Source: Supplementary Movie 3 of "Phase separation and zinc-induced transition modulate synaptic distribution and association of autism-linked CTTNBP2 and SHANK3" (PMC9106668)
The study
CTTNBP2 is a neuron-specific, autism-linked protein, and much of its C-terminal part is predicted to be intrinsically disordered. The authors study the physical state of the protein in solution, in cell lines and in cultured neurons, and how zinc and autism-linked mutations affect it.

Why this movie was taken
It is one of three example recordings (Movies 3-5) of the purified protein in solution. There are no cells. Full-length CTTNBP2 tagged with GFP was made in insect cells, purified, and mixed at 10 µM with 3% polyethylene glycol (PEG), a crowding agent that mimics the crowded inside of a cell. Green is GFP fluorescence, so it shows where the protein is; the paper calls the bright green bodies condensates. Single panel, recorded in real time on an LSM980 confocal microscope with Airyscan 2. The related figure shows stills at 400-s intervals, but the time between movie frames is not stated, and no clock or scale bar is visible in the two frames checked.

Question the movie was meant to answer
How do the green bodies of purified protein behave over time, alone and when near one another?

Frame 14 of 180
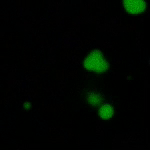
Purified GFP-tagged CTTNBP2 has separated into a protein-rich phase and a surrounding solution so depleted that it looks almost black at this display setting. No cell, partner protein or energy source is present, so the clustering must come from the protein itself and the PEG, which takes up volume and favours protein-protein contacts. In neurons, CTTNBP2 binds cortactin through its C-terminal proline-rich region and helps maintain dendritic spines. Its N-terminal coiled coil self-associates and also binds that C-terminal region (PMC7654188), and the long disordered part probably adds weak contacts; together these could build a network.

The condensates near the centre have only just arrived. Their place was empty until the frame before last, faint haze marked it one frame ago, and they are now large and bright together. Growth from dissolved protein should pass through small stages, so they probably sank into the optical section already formed.

Liquid droplets that touch should merge and round up, driven by surface tension and slowed by viscosity, whereas a gel or solid should keep its shape. One condensate is nearly circular, but the central one has three blunt lobes, as if several bodies had joined without rounding up. It could be still relaxing or already stiff, and one frame cannot decide. Beside the round condensate lies a dimmer, blurred one, probably at another depth, so their apparent closeness need not mean contact.

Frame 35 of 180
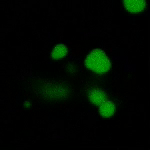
The central condensate first finishes arriving and then relaxes slowly, as a viscous protein-rich material would under surface tension. It enlarges by nearly a third in this plane, about half of that in the first step, which is better explained by sinking further into the section than by flow. After that its outline changes gradually: its hollows partly fill and its three lobes soften into a rounded triangle. This weakens the idea that it was already rigid. It has not become round, so a gel-like network resisting flow remains possible.

A pear-shaped condensate appears abruptly nearby, already large, so it probably drifted or sank into the optical section rather than growing from dissolved protein. Its narrow end then blunts while its area hardly changes, which is cleaner evidence of rounding. A diffuse, elongated GFP signal brightens later, probably more condensed protein approaching focus.

The dim neighbour of the round condensate has brightened and sharpened, and their edges now seem to meet, but a deep notch persists and fusion is not shown. The smallest bodies fade meanwhile, so the section is probably moving in depth; some of the outline change could reflect a different slice, and contact still isn't certain.

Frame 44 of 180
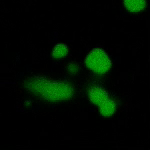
The touching pair is now probably joining: a broader, evenly bright bridge of GFP-CTTNBP2 spans the former notch, as if protein were flowing into a neck. Surface tension would drive this, because one shared surface costs less than two. Both lobes remain distinct, so rounding lags behind contact, as expected for a viscous or partly gelled phase. The upper lobe is also still coming into focus, which could widen the apparent neck.

The diffuse signal resolves into a large elongated condensate with a broad end and a thinner, dimmer tail. It brightens along its whole length in steps spread over the interval, roughly tripling, while a nearby small body brightens too and another fades. Such opposite changes suggest shifting depth rather than new condensation. Its length suggests several bodies joined without yet rounding up.

The central condensate barely changes and keeps its rounded-triangle outline, so its relaxation has slowed, or its network now resists further flow.

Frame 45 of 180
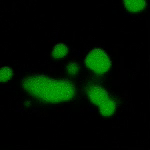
Condensed CTTNBP2 is still arriving and settling, while bodies already in focus hardly change shape. A rounded condensate appears at the edge of the field in a single step, already sharp and about as bright as its neighbours. Growth from the depleted solution should pass through smaller stages, so this body probably drifted or sank into view.

The elongated condensate's dim tail has become nearly as bright as the rest, and both ends now look broad. The thin tail described earlier was therefore probably a part lying out of focus, not a real taper. The whole body may be settling or levelling; protein flowing into the tail would be expected to shrink the other end, which does not happen. Its shallow waist fits two or more joined bodies that have not rounded up.

The touching pair keeps its notch and the central condensate its rounded triangle, so any relaxation is slow compared with these arrivals.

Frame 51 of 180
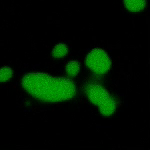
The elongated condensate appears to finish entering the optical section and then to hold its shape. Its upper edge sharpens and moves outward mostly in the first step, then creeps. It does not shorten, as rounding would require, so its shallow waist still suits a slow-flowing or partly gelled CTTNBP2 phase.

Some of this enlargement is probably a moving section rather than settling protein. The touching pair widens together with the elongated condensate, while the tiny far-side body dims by more than a quarter and the isolated pear-shaped condensate shrinks slightly. Different bodies changing in opposite directions at once is what a drift in depth would give.

The small neighbouring body brightens and widens quickly, then more slowly, and lengthens toward the large condensate until only a faint GFP signal separates them. Joining may be starting, but no full-brightness neck exists, and the same drift could explain it.

In the touching pair, the notch facing away from the elongated condensate is now almost filled, while the opposite notch remains. Neck growth is possible, but both lobes widen as well and blurred material lies beside the filled side. Dim GFP also lies between the pair and the nearly unchanged central condensate, probably condensed protein at another depth that might link them.

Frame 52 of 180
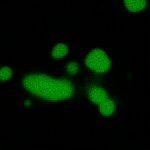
The condensates have probably changed little in this single step; the optical section is now cutting them at another depth. The tiny body on the far side of the elongated condensate more than doubles in brightness and the isolated pear-shaped condensate widens, while the small body beside the elongated condensate loses about half its area and the faint GFP-CTTNBP2 signal between them nearly disappears. The elongated condensate itself loses about a sixth of its area, back close to its size at frame 45, so most of the enlargement since then was depth rather than settling. Protein dissolving from some bodies and feeding others could not easily do all this at once, whereas a change of focus could.

The touching pair regains its second notch. Surface tension widens a liquid neck and should not carve it back, so the filled notch at frame 51 was probably blurred material from another depth. The neck is still bright, so the lobes do appear joined, but narrowly in this plane. The haze toward the central condensate also fades, so a link there remains unproven, as does joining of the small body.

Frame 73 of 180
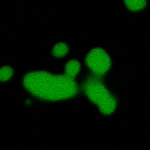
GFP-CTTNBP2 condensates now appear to be connecting into a branched assembly, while remaining far from one round drop. The small body brightens and widens early, partly in one abrupt step, and then gradually acquires a neck to the elongated condensate that reaches about three quarters of full brightness. That is stronger evidence for joining than the earlier haze.

The touching pair's notches fill steadily throughout, leaving a rod with a shallow waist. Real neck growth is plausible, as protein flows into the junction under surface tension, although both lobes widen too. The rod does not shorten.

Depth clearly contributes, because the tiny far-side body loses half its brightness. Frame 51, however, shows that tiny body and the isolated pear-shaped condensate at nearly the same brightness and size as now, so it was probably cut at a similar depth. Against it, the small body's neck is about twice as bright and the pair's waist slightly wider. Focus alone therefore does not explain the joining.

The central condensate lengthens toward the pair, and dim GFP between them rises to about half of full brightness. A fainter signal also begins to span the gap between the elongated condensate and the rod. Both may be linked just out of focus; no full-brightness bridge shows yet.

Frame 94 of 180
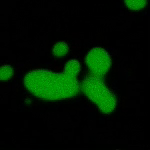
GFP-CTTNBP2 condensates are fusing more completely at their junctions while their bodies barely round up, as expected if surface tension is pulling a very viscous or partly gelled phase. The small body's neck to the elongated condensate broadens gradually at near-full brightness, so that junction now looks continuous. Narrow, sharply curved necks should fill first, because the driving pressure is strongest there, whereas rounding the whole body takes longer.

Between the central condensate and the rod, the dim GFP signal rises from about half to three quarters of full brightness, making a real link likely. The rise is interrupted in the second half by a one-step fall, when the bridge also narrows by about a quarter while the tiny far-side body doubles in brightness. That is a change of focus, and the bridge then recovers. Between the two ends of the interval the isolated condensates keep nearly the same size and the tiny body nearly the same brightness, so comparing them is fair and favours protein filling the junctions.

The rod's upper end broadens toward the elongated condensate. GFP in the remaining gap nearly doubles but is only about half of full brightness, perhaps from a bridge just out of focus, so fusion there is unproven.

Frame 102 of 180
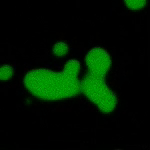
The CTTNBP2 junctions brighten and widen while the far ends of the assembly stay put, but only part of this may be fusion. The bridge from the central condensate to the rod rises to nearly 90% of full brightness and widens by about a quarter, turning a pinched contact into a broader neck. Surface tension needs only a little protein drawn into such tight curves, so a very viscous material can fill its necks long before whole bodies visibly shorten. Partial gelling, or sticking to the glass, could also hold the ends in place.

The elongated condensate and the rod now narrow toward each other across a brighter GFP-CTTNBP2 link, whose neck appears to double in thickness. This makes joining likely, and a bridge thinner than the optical section would look dim even if its protein were fully condensed. The small body stays a blunt finger with a broad, bright neck.

A depth change runs through the whole interval, however. The tiny far-side body loses more than a third of its brightness and the isolated pear-shaped condensate shrinks by about a tenth. When these changed in the same way earlier, the junctions also seemed thicker, so the neck growth here is probably overstated and cannot yet be separated from focus.

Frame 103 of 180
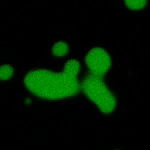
The assembly probably did not come apart in this single step; the optical section has moved to another depth, where its junctions are thinner. The bridge between the central condensate and the rod narrows by about a fifth and dims, mainly on the side facing the elongated condensate, and the thinner neck between that condensate and the rod halves. Meanwhile the tiny far-side body doubles in brightness and the isolated pear-shaped condensate gains about a fifth in area. Surface tension should not thin a broad liquid neck, and nothing visibly pulls the bodies apart.

Both junctions return to about their widths at frame 94, so the growth seen since then was mostly depth. Fusion itself still stands. Frame 52 also followed an abrupt refocusing and showed the isolated pear at almost the same size, and there the gap to the central condensate held less than a fifth of full brightness. It now holds about three quarters, so the bridge has really filled, and its thicker part probably lies above or below this plane. The link to the elongated condensate has risen from about a tenth to more than half, which makes joining likely though less complete. The finger's neck stays broad and nearly as bright, making it the best-supported fusion here.

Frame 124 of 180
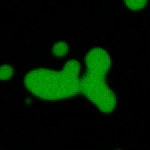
The CTTNBP2 condensates now form one nearly continuous branched body, probably because surface tension keeps drawing dense protein into their junctions. The bridge between the central condensate and the rod fills steadily from about three quarters to almost full brightness, and its waist widens by some 40% at an even pace, leaving no seam. The neck to the elongated condensate grows faster: it becomes nearly three times as thick, and its GFP-CTTNBP2 signal rises from just over half to more than 80% of full brightness. That fusion, uncertain at frame 103, is now well supported.

The tiny far-side body dims by over a quarter and the isolated pear-shaped condensate shrinks slightly, so depth again contributes, as at frame 102. Yet that shift looks small beside the filling of both junctions, which favours some real flow.

The finger's base broadens slightly, but the assembly's outer ends hardly move. Local fusion thus outpaces overall rounding, which fits a very viscous liquid, partial gelling or adhesion to the glass. Even brightness shows a continuous dense phase, not that molecules mix freely within it.

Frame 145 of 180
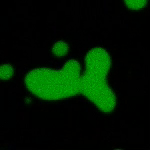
The CTTNBP2 condensates are completing their last weak junction, between the elongated condensate and the rod, while the assembly as a whole hardly rounds up. GFP-CTTNBP2 in this link rises gradually to nearly full brightness, mostly in the first half of the interval, and the neck thickens by about a third, more slowly toward the end. The waist between the rod and the central condensate also broadens by about a sixth, and the finger's base merges further into its neighbour.

Depth is a weaker explanation this time. Near the end the section shifts abruptly again: the tiny far-side body, which had been dimming, brightens by more than half and the isolated pear-shaped condensate widens. Earlier shifts of this kind visibly dimmed the junctions, but now both keep their brightness and narrow by only about a twentieth. The dense phase therefore probably fills the necks through more of their depth. Real flow into them is better supported, driven by surface tension where the curves are tightest.

The outer ends barely move, and the finger keeps its tip and the cleft beside it. The dense phase can still flow locally, so a fully rigid solid is unlikely, but high viscosity, partial gelling and adhesion to the glass remain indistinguishable here.

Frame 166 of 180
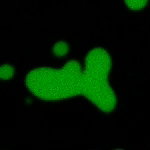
The fused CTTNBP2 body is continuing to relax from its junctions outward, and its cleft is filling. The neck between the elongated condensate and the rod widens by about a third, gradually and almost entirely from the side beside the finger, where the cleft floor keeps rising; the opposite side moves little. The rod's waist also fills slightly. Dense protein probably flows into these concave regions, where surface tension creates the strongest inward pull, and the sharpest curve is the one that changes most.

The finger protrudes less, mainly because the shoulder at its base fills, making it a blunter bump. Its tip drops slightly, but the upper edge of the isolated pear-shaped condensate drops by almost as much, so there is no clear sign that this convex end is giving up material. The elongated condensate's far end also seems to retreat, but isolated condensates shift the same way, so that is mostly drift of the whole field and the assembly's length is nearly unchanged.

The tiny far-side body dims and the pear narrows slightly, so depth could contribute a little to the neck growth. Still, the steady changes favour slow viscous flow; partial gelling or adhesion to the glass could still restrain overall rounding.

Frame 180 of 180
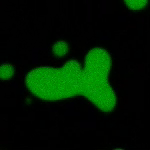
The fused CTTNBP2 body is still relaxing, but only slightly, and mostly at the cleft between the finger and the rod. There GFP-CTTNBP2 fills the cleft floor a little further, and the opposite side of the neck flattens marginally. Midway the section shifts again, with the tiny far-side body and the isolated pear-shaped condensate enlarging in one step, yet the junctions neither dim nor narrow noticeably. A depth change therefore need not explain the filling. Surface tension probably still draws dense protein into the sharpest concave curve.

The finger's tip does not drop measurably; its shoulder is mainly filling from below.

By the end, separate condensates have become one evenly bright body with no seam, so the dense phase can merge and flow locally. It remains branched, though, which fits a very viscous or partly gelled network, perhaps held by the glass. Bleaching part of it and watching GFP recover would show whether molecules still exchange inside. Isolated condensates stay apart, so fusion here appears to need contact.

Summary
Purified GFP-CTTNBP2 with PEG forms a protein-rich phase in depleted solution without cells, partner proteins or an energy source. Contacts through its coiled coil and disordered region probably hold this phase together. Surface tension favours merging and rounding, while viscosity or network elasticity resists. From frames 13 to 45 several large bodies appear, probably by drifting or sinking into focus, and the three-lobed central condensate softens into a rounded triangle. By frame 94 a small body has joined the elongated condensate as a finger, and the touching pair has become a rod. The rod's bridge to the central condensate and its link to the elongated one are well supported by frame 124. The last neck reaches nearly full brightness by frame 145, then thickens. At frame 180 one evenly bright, seamless body remains branched, its outer ends hardly moved. The section drifts in depth and jumps back at frames 52, 86, 103, 142 and 173. The first three jumps dim or thin the bridges; the last two barely do, as expected once the necks are full. Timing is in frames because the interval is not given.

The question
Partly answered. Condensates near one another fuse. The first frames after the jumps at 52 and 103 probably lie at similar depth, and between them the central bridge rises from under a fifth to about three quarters of full brightness, so focus alone cannot explain it. Movies 4 and 5 agree: bodies that meet form necks that fill, yet end as a dumbbell and as a drop with a bump. Alone, condensates stay separate and become rounder: the central one between frames 14 and 45, and a small pear-shaped one between frames 45 and 94, though depth may contribute. Isolated bodies other than the tiny ones keep similar sizes here, whereas some in Movies 4 and 5 enlarge several-fold in the plane, by sinking, spreading on glass or taking up protein. Fusion argues against a fully rigid solid but is incomplete. The movie cannot separate a very viscous liquid from a partial gel or glass adhesion, and it does not show molecular exchange.

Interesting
First, necks fill while outer ends stay put: from frame 103 to 180 the assembly shortens by only about 3% while its thinnest neck thickens about fivefold. Sharp curves may simply relax first, or gelling or adhesion may pin the ends. The pattern is fairly certain, its cause is not. Timed three-dimensional imaging on passivated and untreated glass, with photobleaching and optical-trap fusion, would help.

Second, the small isolated pear becomes nearly round by frame 94, while the large assembly stays branched. In other condensates fusion time rises in proportion to droplet radius, and elasticity also changes it (PMC8514506), so one material might explain both; ageing into a gel is an alternative. Confidence is moderate. Measuring fusion time against size and sample age would test this.

Third, a tiny body present from the first frame, before the elongated condensate arrived beside it, never merges but fades. Just after the jumps, when the isolated pear returns to nearly the same size, it is dimmer each time after frame 86, reaching less than half its frame-52 signal by frame 173, although the large bodies stay bright. Slow loss of protein through the depleted solution to larger condensates is possible; inexact refocusing is the alternative. Confidence is low. Depth stacks, plus mixing differently labelled condensates to follow exchange, would distinguish these.

